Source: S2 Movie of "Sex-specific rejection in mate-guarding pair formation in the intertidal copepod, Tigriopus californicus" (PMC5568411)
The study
In this genus a male can capture another individual with his first antennae and keep clasping her before copulation (mate guarding). The authors put one target animal into the well of one adult male (the "capturer"), film the pair from above for 10 min, and measure how often guarding attempts start and how long each capture lasts, with different kinds of target.

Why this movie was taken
It is an example of a male with a living adult female target (virgin, according to the text), and is the same event as S1 Movie played at half speed. One well of a 48-well plate, holding 400 µl artificial seawater on an LED light pad, at about 23°C; ordinary colour video, no fluorescent markers. A fading red label in the first frame, "Target (adult female)", points to the darker animal near the right wall; the other animal is the adult male. Recorded at 30 frames per second; many frames are repeats because of the slowing. No clock or scale bar.

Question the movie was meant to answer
How do the male and the female move and interact when they share a well, and does any contact between them last?

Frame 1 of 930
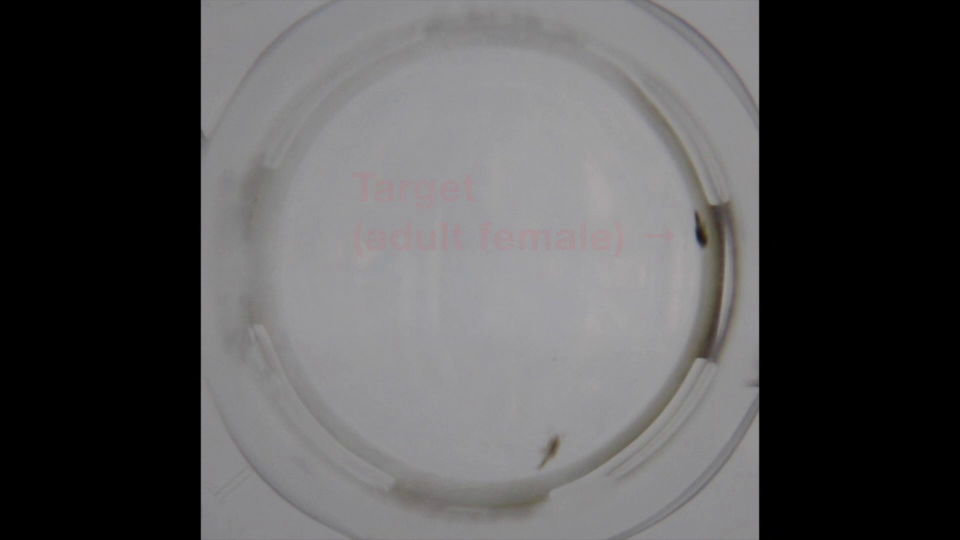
The two animals are adult *Tigriopus californicus*, small harpacticoid copepods of splash pools, sharing one shallow well. Both swim by beating their thoracic legs and bending a jointed body. The male also carries a tool the female lacks: his hinged first antennae work as a pair of grasping claws. In this genus, males clasp a female and carry her until she is ready to mate, which pays because females generally mate only once and a virgin is worth holding. Work on *Tigriopus* and its relatives suggests that males judge a partner largely at close range or on contact, from chemicals on her surface, so a male must first come near her. The experiment probes that step: whether meetings turn into attempts at capture, and whether the clasp holds.

At present the pair is unformed. The labelled female, dark and compact, lies along the wall, while the paler male, his body tapering to the tail, sits near another stretch of wall. More than half a well's width, several body lengths, separates them, so his antennae cannot be holding her. A single frame cannot show whether either is swimming or resting, or whether he has detected her.

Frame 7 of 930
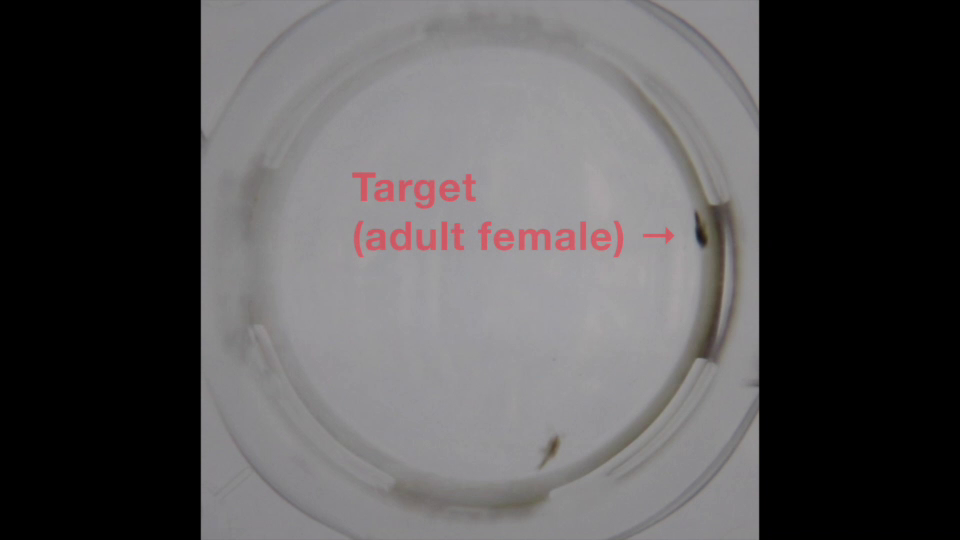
The pair is still unformed, and no time has passed for either copepod: the opening picture is held still while the label appears. The female stays along the wall and the male keeps the same place and posture several body lengths away, so his antennae have nothing to grip.

This stillness is therefore not rest, and it carries no sign of whether the male has detected the female or whether she would avoid him. *Tigriopus* generally moves in short darts broken by stops, so either animal could have been between darts when this picture was taken.

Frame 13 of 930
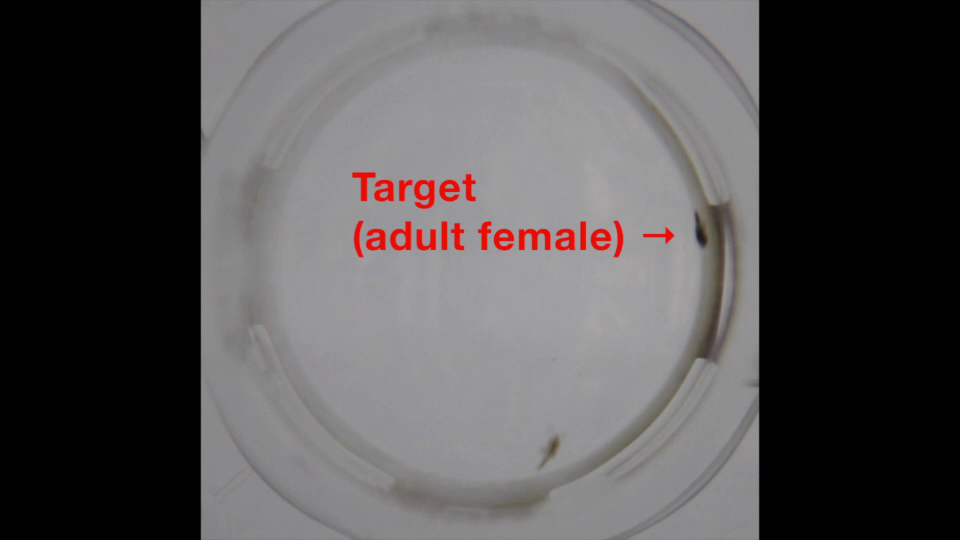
The male and female remain apart and unpaired in the same held picture: she still lies along the wall, and he is several body lengths away, with no turn toward her and no grasp.

Even the fine outline of the male, including the small projections beside his body, is sharp and unchanged. A dart would smear that outline, so at the single moment captured neither animal was darting. That is all this stretch can report, because no time passes for the animals; it says nothing about whether he senses her or whether she would avoid him.

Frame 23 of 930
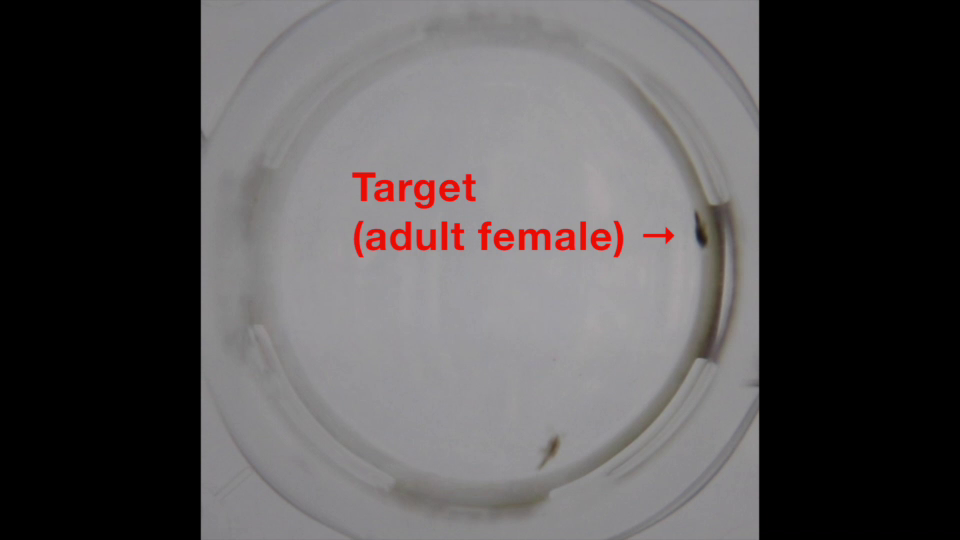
The pair has still not formed, and neither copepod has visibly changed: the female stays against the wall and the male keeps his place and posture several body lengths away, with no approach, grasp or escape. With the label now at full strength, this stretch still looks like a held opening picture, so it cannot be counted as resting time for either animal. It serves only as the starting point: a free male and a free female, out of reach of his antennae. If he does depend on close-range or contact cues, as work on the genus suggests, one of them will have to swim before he can try to capture her.

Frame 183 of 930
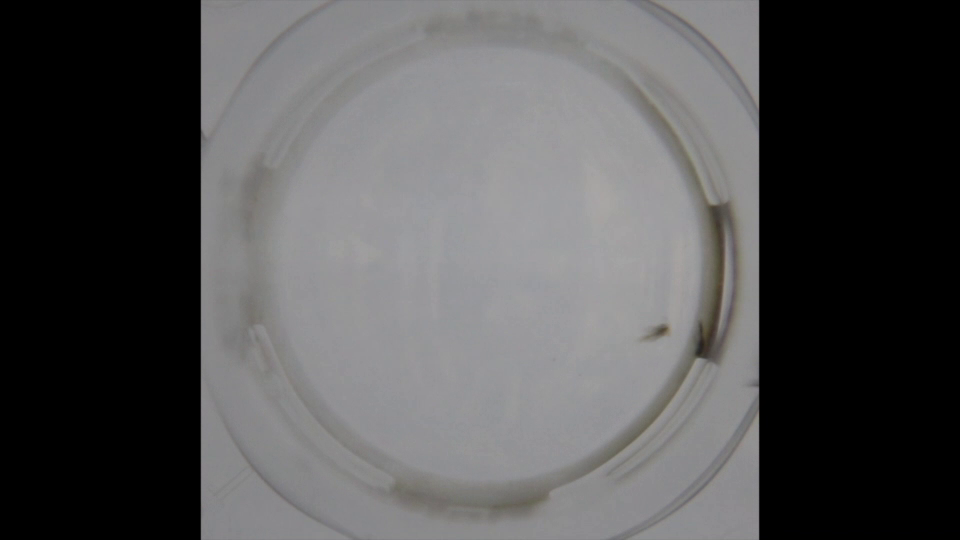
The pair is now converging, because both copepods have started to swim. At frame 159 each is still close to its starting place, but over about 0.4 s of their own time the male crosses roughly four or five body lengths, and the female slides along the wall toward his side of the well. Both advance in steps: the male smears during a dart, then stops sharply enough to show his spread antennae and legs. This supports the stop-and-go swimming described earlier, probably powered by brief bursts of thoracic leg strokes.

The male's heading swings toward the female's part of the wall, and only about a body length now separates them, with no contact or grasp. He may be tracking her, through a chemical trace or the water she disturbs, but chance convergence in a small well would look the same. The female's steps carry her nearer to him, so they do not yet look like escape. The male is approaching the range where contact cues could act.

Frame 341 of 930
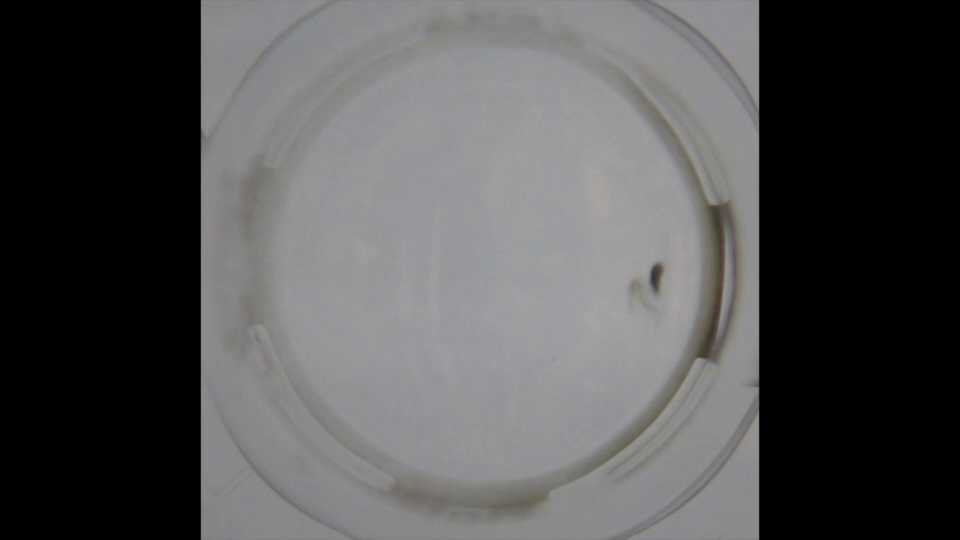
The male has captured the female by her tail. Only about 0.13 s of their own time after frame 183, his front end meets her trailing tail while her head is against the wall. For the next half second the two jostle there, his body flipping about while he stays at her tail. She then reverses her heading almost completely within about 0.1 s, and he comes round with her, still at the tail tip. A chaser would have been left behind by so fast a turn, so his hinged first antennae have probably already closed on her. A fine strand between his head and her tail tip fits this, though the antennae themselves are barely resolved.

The pair then stays almost still beside the wall for about 1.7 s, drifting less than one body length. During this pause he draws up from the end of her tail to lie alongside her hind body, perhaps shifting his grip forward, and he may be sampling her surface chemicals.

From about frame 327 she bends, turns and swims about two body lengths along the wall side. He is blurred and swings to her flank, but the space between their bodies never exceeds a small fraction of a body length, so the hold survives this first swim. Her bending could be resistance or ordinary swimming.

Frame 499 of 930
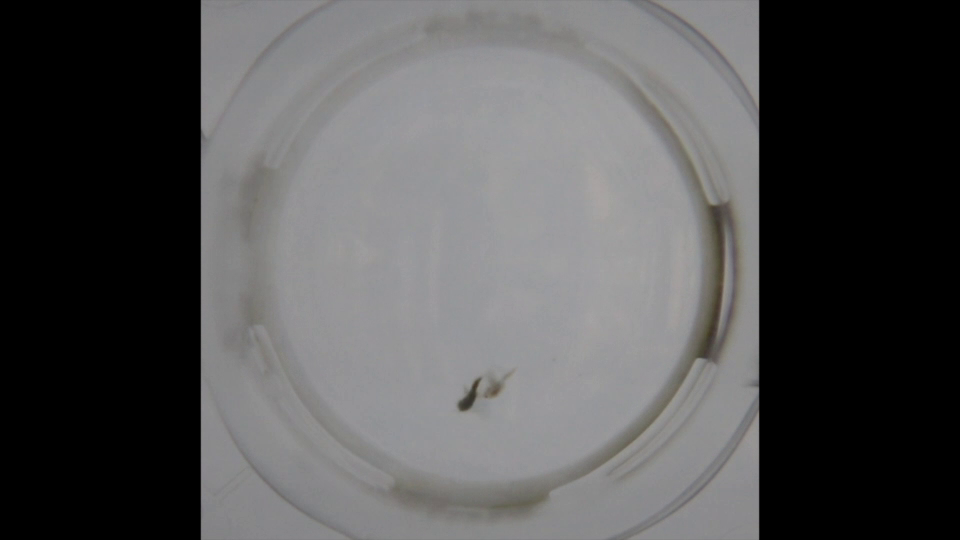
The male keeps his hold while the female tows him across the well, which makes a real clasp much likelier than close pursuit. She darts from the wall side into mid-well, about two and a half of her body lengths, and after a brief stop and twist the pair rests for about 1.2 s of their own time, hardly moving. A second dart and a rest of nearly half a second follow. Then she swings her heading sharply and, within about 0.2 s, carries him roughly four body lengths. He starts, turns and stops with her each time, and the bodies never part by more than a small fraction of a body length, so a release and recapture is very unlikely.

His head has moved from her tail end to about the base of her abdomen, just behind her broad front body, and in the first pauses a faint strand joins it to her there, probably his antennae. Where her legs show in outline, he lies on the opposite side, so he is probably gripping her back.

Her thoracic legs may power the darts while he is towed, or both may swim. Established *Tigriopus* guards typically clasp the front shield, so this may be an early grip that has advanced only part of the way.

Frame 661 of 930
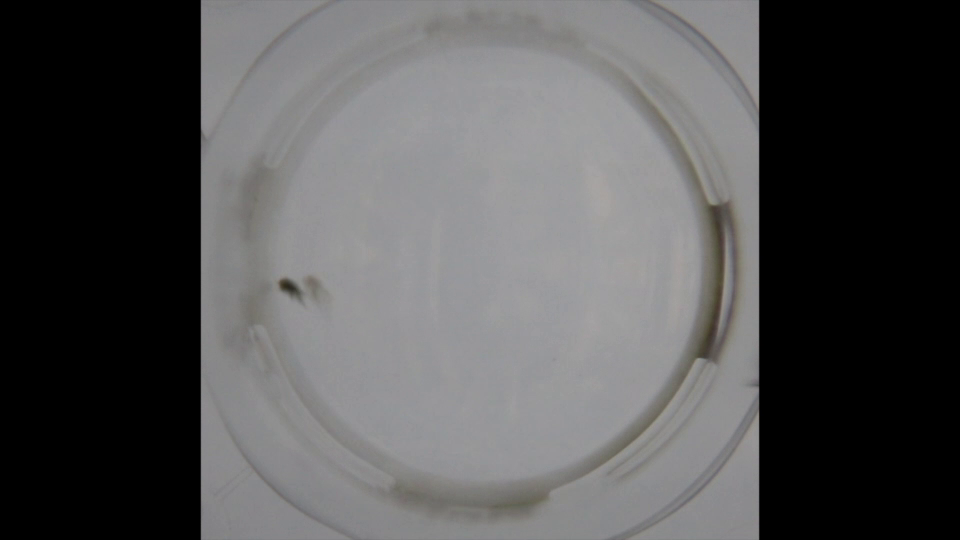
The male holds on to the female's hind body while she swims on to the opposite part of the well and then along its wall, so the capture is sustained. She first drives on until her head reaches the wall, then flips; he swings from straight behind her to her side and back again without letting go. She then works along the wall in separate darts, with rests of about half a second between the first few. Over the latest 0.4 s, the pair rests, thrashes and darts, pauses, then darts again, moving roughly three of her body lengths. Throughout the interval the two bodies stay within a small fraction of a body length of each other. A flexible link at the antennae would allow his body to trail, line up or swing round her tail in this way; a free pursuer would be unlikely to regain that position after every dart.

She leads each move, so her thoracic legs probably supply much of the thrust, perhaps with his help. The thrashing could be resistance, but the pair also stays together through the pauses. He has advanced no farther than the base of her abdomen, so this is not yet the typical guarding posture at her front shield.

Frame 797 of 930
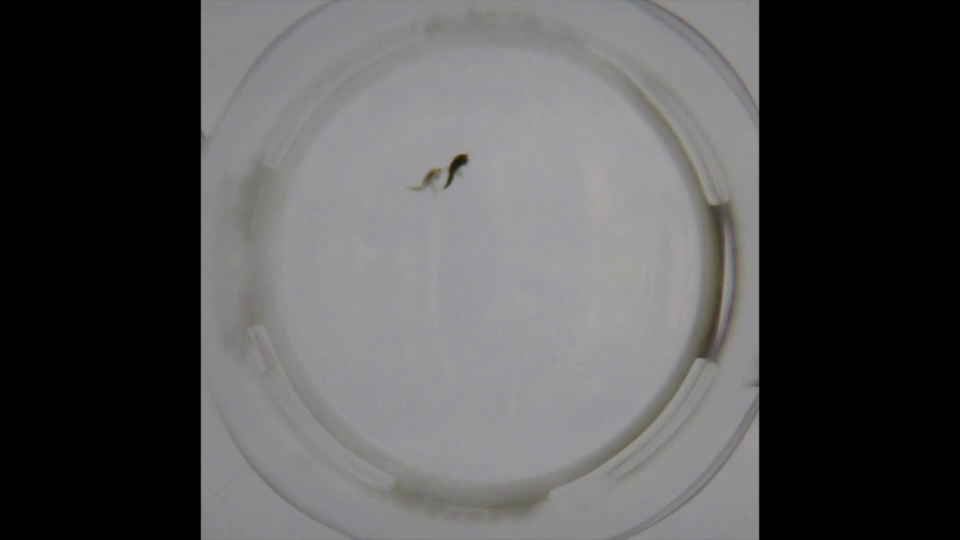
The male still holds the female through a series of turns that would shake off a follower. She swims along the wall, turns away from it and rests twice for about a third of a second. In the second rest a faint strand again runs from his head to the base of her abdomen, the best view so far of what is probably his antennal grip. She then darts and rolls within about 0.1 s, and he comes out on her other flank as seen from above. He still lies on the side away from her legs, so he has probably kept his place on her back while the pair rolled together.

In a further dart lasting about 0.1 s, both copepods advance more than one of her body lengths and stop together. Over the next 0.3 s or so, the female swings steeply, while the male barely changes heading and stays at her rear. Without the smear of a dart, her turn is probably a small body flex or the last of her momentum, pivoting around a flexible grip at his antennae.

He has still not reached her front shield, so the capture persists without the typical guarding posture.

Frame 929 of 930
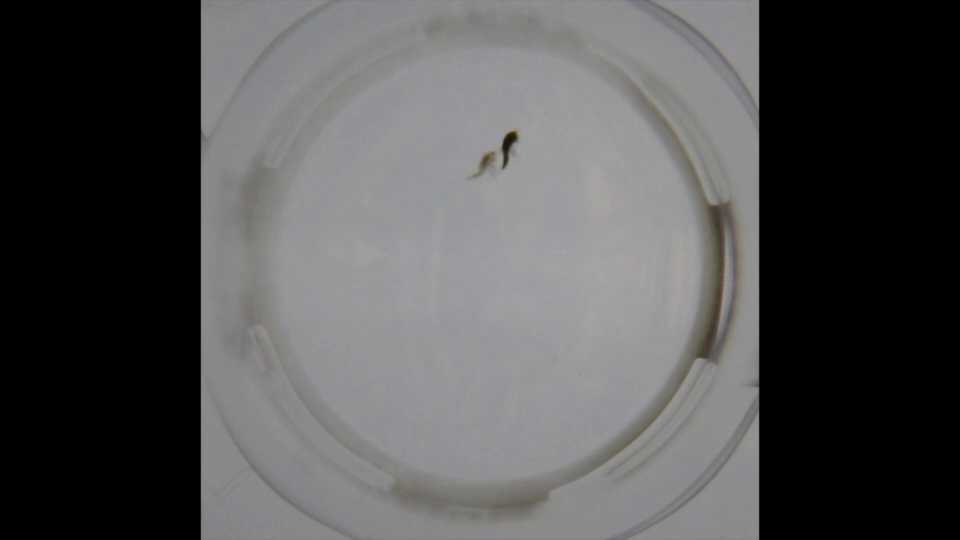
The male is still holding the female as the movie ends, so the contact lasts to the end of the clip. In this interval she darts to the wall, pauses, and swings right round within about 0.1 s, then heads back into the well with two rests of a third to half a second. He is carried through each of these moves with his head at the base of her abdomen. In the last quarter second she leads a series of short darts covering about three of her body lengths and swings her heading by roughly a right angle. He turns with her, stays on the side away from her legs and stops when she stops, as expected if his antennae hinge him to her back.

Her thoracic legs probably power much of this movement. Whether she is resisting or simply swimming remains unclear, but none of her turns has dislodged him.

From the first contact the association spans about 12 s of their time, with the two bodies never visibly parting after the first scuffle at the wall. He never visibly reaches her front shield, so the frames support a sustained hold on her hind body, but not the typical guarding posture or how long the capture ultimately lasts.

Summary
A *Tigriopus* male must reach a female before he can grip her with his hinged first antennae, and work on the genus suggests that he judges her by surface chemicals. Females mate only once (PMC7607713), so a virgin is worth holding. Times here are the animals' own, counted from frame 161; before that the picture is held, so the early stillness is not rest.

At 0–0.4 s both copepods swim in darts and their paths converge. At 0.5 s (frame 191) his front end meets her tail at the wall. They jostle, and at about 1 s she reverses her heading and he comes round with her, still at her tail tip (frame 223). The pair then stays nearly still for about 1.7 s while he draws up beside her hind body. By about 3 s (frame 345) his head is at about the base of her abdomen, on the side away from her legs. From then to the end at 12.8 s she leads in darts and turns across the well and along its wall, with rests of up to 1.2 s (frames 381–453), and he stays attached. He is never seen at her front shield.

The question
The movie largely answers this. Both animals swim in darts and pauses, converge and touch (frames 163–191). The contact then lasts about 12 s, to the end of the clip. After frame 223 the bodies never part by more than about a sixth of her length, through reversals, rolls and darts of several body lengths. In the same study's clip of a male target, a released pair moved more than two body lengths apart within about 0.3 s, so a release here should have been obvious. A faint strand between his head and her hind body in several pauses is probably the antennae, although they are not clearly resolved. The movie cannot show how the male recognised her, when the capture ends, or whether males hold virgin females longer than other targets. The companion clips of a male and a mated female target end in detachment after 7 and 6 s, a contrast in the expected direction but only one pair each. That needs the paper's comparisons across many pairs.

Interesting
1. He appears to ride on her back: where her legs show in outline, he lies on the opposite side, even after a roll brings him to her other flank as seen from above (frames 757–769). A grip fixed to her back would explain this; chance viewing angle is the alternative. My confidence is moderate. High-magnification side views, or fixing pairs soon after capture, would locate the grip.

2. His hold seems to advance from her tail tip to the base of her abdomen within about 3 s, then go no farther for nearly 10 s. An early hind hold may be a separate stage, perhaps for assessing her, or her darting may prevent him from moving forward. The early advance is fairly sure, its meaning a guess. Following pairs for minutes, with intact, weakened or anaesthetised females, would test whether her movement delays the shift.

3. She alternates darts with pauses, including about 1.7 s soon after capture and 1.2 s in mid-well, yet nothing dislodges him. The darting could be resistance or ordinary stop-and-go swimming; a pause could be a response to being held. The pauses are sure, their cause very uncertain. Comparing dart and pause lengths in lone and newly captured females would separate these.

